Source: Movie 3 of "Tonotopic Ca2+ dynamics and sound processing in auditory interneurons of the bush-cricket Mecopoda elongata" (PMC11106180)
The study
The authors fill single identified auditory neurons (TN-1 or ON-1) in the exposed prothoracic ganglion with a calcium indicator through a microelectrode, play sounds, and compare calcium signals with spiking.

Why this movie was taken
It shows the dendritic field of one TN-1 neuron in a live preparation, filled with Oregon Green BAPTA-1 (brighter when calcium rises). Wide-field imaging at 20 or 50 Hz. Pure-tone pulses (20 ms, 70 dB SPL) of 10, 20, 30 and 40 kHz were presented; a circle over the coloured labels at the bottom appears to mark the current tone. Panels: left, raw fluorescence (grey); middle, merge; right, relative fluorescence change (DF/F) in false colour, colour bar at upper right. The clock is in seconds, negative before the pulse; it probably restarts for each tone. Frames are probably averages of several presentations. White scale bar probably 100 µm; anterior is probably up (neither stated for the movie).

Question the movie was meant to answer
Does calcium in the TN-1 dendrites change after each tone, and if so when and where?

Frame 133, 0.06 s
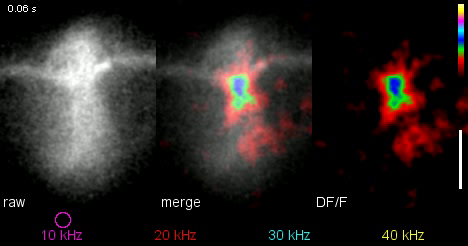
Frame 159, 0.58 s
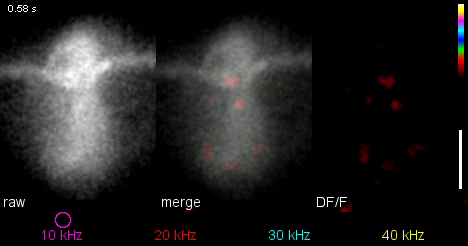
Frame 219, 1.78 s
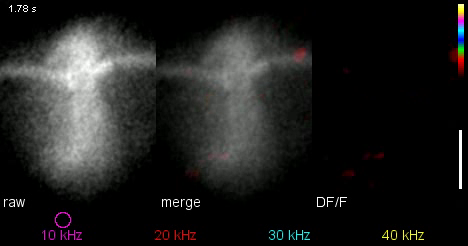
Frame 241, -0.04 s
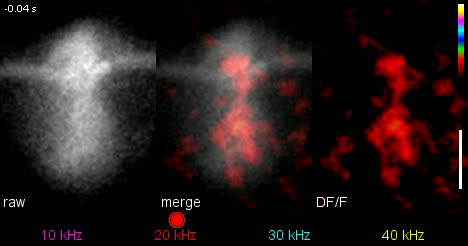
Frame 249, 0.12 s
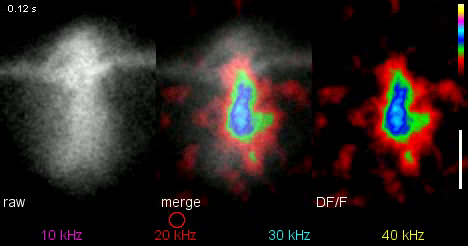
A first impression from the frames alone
The strongest calcium site steps backward from 10 to 40 kHz inside one neuron, and the two ends reverse in strength. Frames: the 10 kHz focus is just behind the neurite junction, 20 and 30 kHz fill a longer column farther back, and 40 kHz is centred in the mid-posterior lobe. The site behind the junction is stronger at 10 than at 40 kHz, while the mid-posterior site shows the opposite. A common gain or dye-loading difference cannot reverse the order of two sites. Established: bush-cricket ear afferents end tonotopically. Inference: TN-1 keeps that map as local dendritic calcium although its spike output merges all frequencies, so frequency-specific local adaptation or gain control would be possible. The background does not state this result, but the study may already report it.

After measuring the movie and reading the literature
Each pitch lights its own dendrite region
In one bush-cricket hearing neuron, low-pitched sound raises calcium towards the front of its dendrites and high-pitched sound further back, a map that is real in the movie and is the title result of the source paper.

TN-1 is a single neuron in the bush-cricket's first hearing centre. Ear fibres enter that centre in order of pitch, low in front and high behind. The first reader saw calcium inside this one cell move backward from 10 to 40 kHz, with front and rear sites swapping rank. In this one cell, that is real at the two ends.

First, what does not hold. A separate step from 20 to 30 kHz is not resolved: the brightest point lies at 120-124 pixels for 20 kHz and 116-120 for 30 kHz, and the midpoints swap at a strict threshold. The bright "neurite junction" appears to be a mark on the ganglion surface (Fig. 4b). The printed clock is offset from the signal.

What does hold: converted back to numbers with the authors' recipe, midpoints lie at 88, 112, 122 and 134 pixels for 10, 20, 30 and 40 kHz. The front band beats the rear in 16 of 16 early frames at 10 kHz and in 1 of 16 at 40 kHz. Raw brightness shows the same reversal of front and rear with either of two baselines, although absolute rear strength at 10 versus 40 kHz depends on the baseline. Image drift is at most a quarter pixel.

The pattern repeats in the one other pure-tone movie, from one ON-1 cell: the dendritic side shifts clearly, the axonal side less. The two chirp movies cannot test frequency.

The best explanation is that each tone activates its own band of ear fibres and calcium rises where those contact the dendrite. Spiking alone does not explain it, because 10 and 40 kHz evoke similar spike counts at different sites. Untested here: other sound levels, tone order, the route of calcium entry, and whether local calcium causes adaptation.

None of this is new. The paper is titled for it; its Results describe the same front, centre and rear sequence and cite this movie. Fig. 4e plots midpoint against frequency in three TN-1 cells, 1.9 um per kHz, R2 0.82. Frequency-specific adaptation of spikes is shown in Fig. 10, N = 3. The nearest separate paper opened maps touch along one cricket neuron's dendrites by the same midpoint method (PMC6171068). The finding is correct, narrower than worded, and already published, so interest is low.

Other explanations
1. Display scaling, noise or threshold. Against: the 10 versus 40 kHz reversal survives decoding, window and threshold changes, and both raw baselines. For: the 20 versus 30 kHz order depends on the measure. 2% for the ends; it may explain the 20-30 step.
2. Movement, focus or bleaching. For: mean raw brightness differs between clips (62-76) and front raw brightness drifts -2.9% per 60 late frames at 10 kHz. Against: XY shift at most 0.25 px; uniform gain cannot reverse two sites; the reversal holds with either baseline. Axial focus cannot be excluded from 2D images. 2%.
3. Level effect: 70 dB is a different height above threshold for each tone. Untestable here. Against: strength alone would not lower the front site while the rear site rises. 5% as main cause; it may alter spread.
4. Spike-driven calcium. For: TN-1 mean DF/F tends to follow spike count (Fig. 6). Against: similar counts at 10 and 40 kHz, different sites. 3% as cause of the map; likely adds a shared background.
5. Order or carry-over. Randomisation not stated. Against: 6 s interval, decay within about 2 s. 2%.

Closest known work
PMC11106180 (source paper, opened): same neuron, same tones, same map, same proposed function. Nothing of substance is left as new.
PMC6171068 (passages opened): calcium midpoint maps touch position along the dendrites of one cricket antennal interneuron, 4.8 um per mm, R2 0.64, N = 5. Same principle and method; different sense, and sites were stimulated electrically.
PMC2876097 (passages opened): retinotopic local dendritic calcium in single fly visual neurons. Same principle; vision.
Cited by the source paper and not opened: Presern et al. 2015 and Baden and Hedwig 2007 (localised calcium in auditory neurons of another bush-cricket and a cricket), Baden and Hedwig 2010 (afferent tonotopy), Schul et al. 2012 (frequency-specific adaptation of TN-1).

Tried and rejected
First colour decode read black as full scale; redone. A four-step ordering of the strongest pixel was tested and failed between 20 and 30 kHz. Raw brightness was retested with a pre-tone baseline: the 10 versus 40 kHz reversal held; the small rear advantage at 20 and 30 kHz did not. Drift, saturation and late-frame noise were tested as causes of the end-to-end reversal and rejected. No p-value is offered because frames are smoothed averages of one cell. The raw panel is contrast-stretched, so its percentages are not physical DF/F. Response latency was not used because of the clock offset.

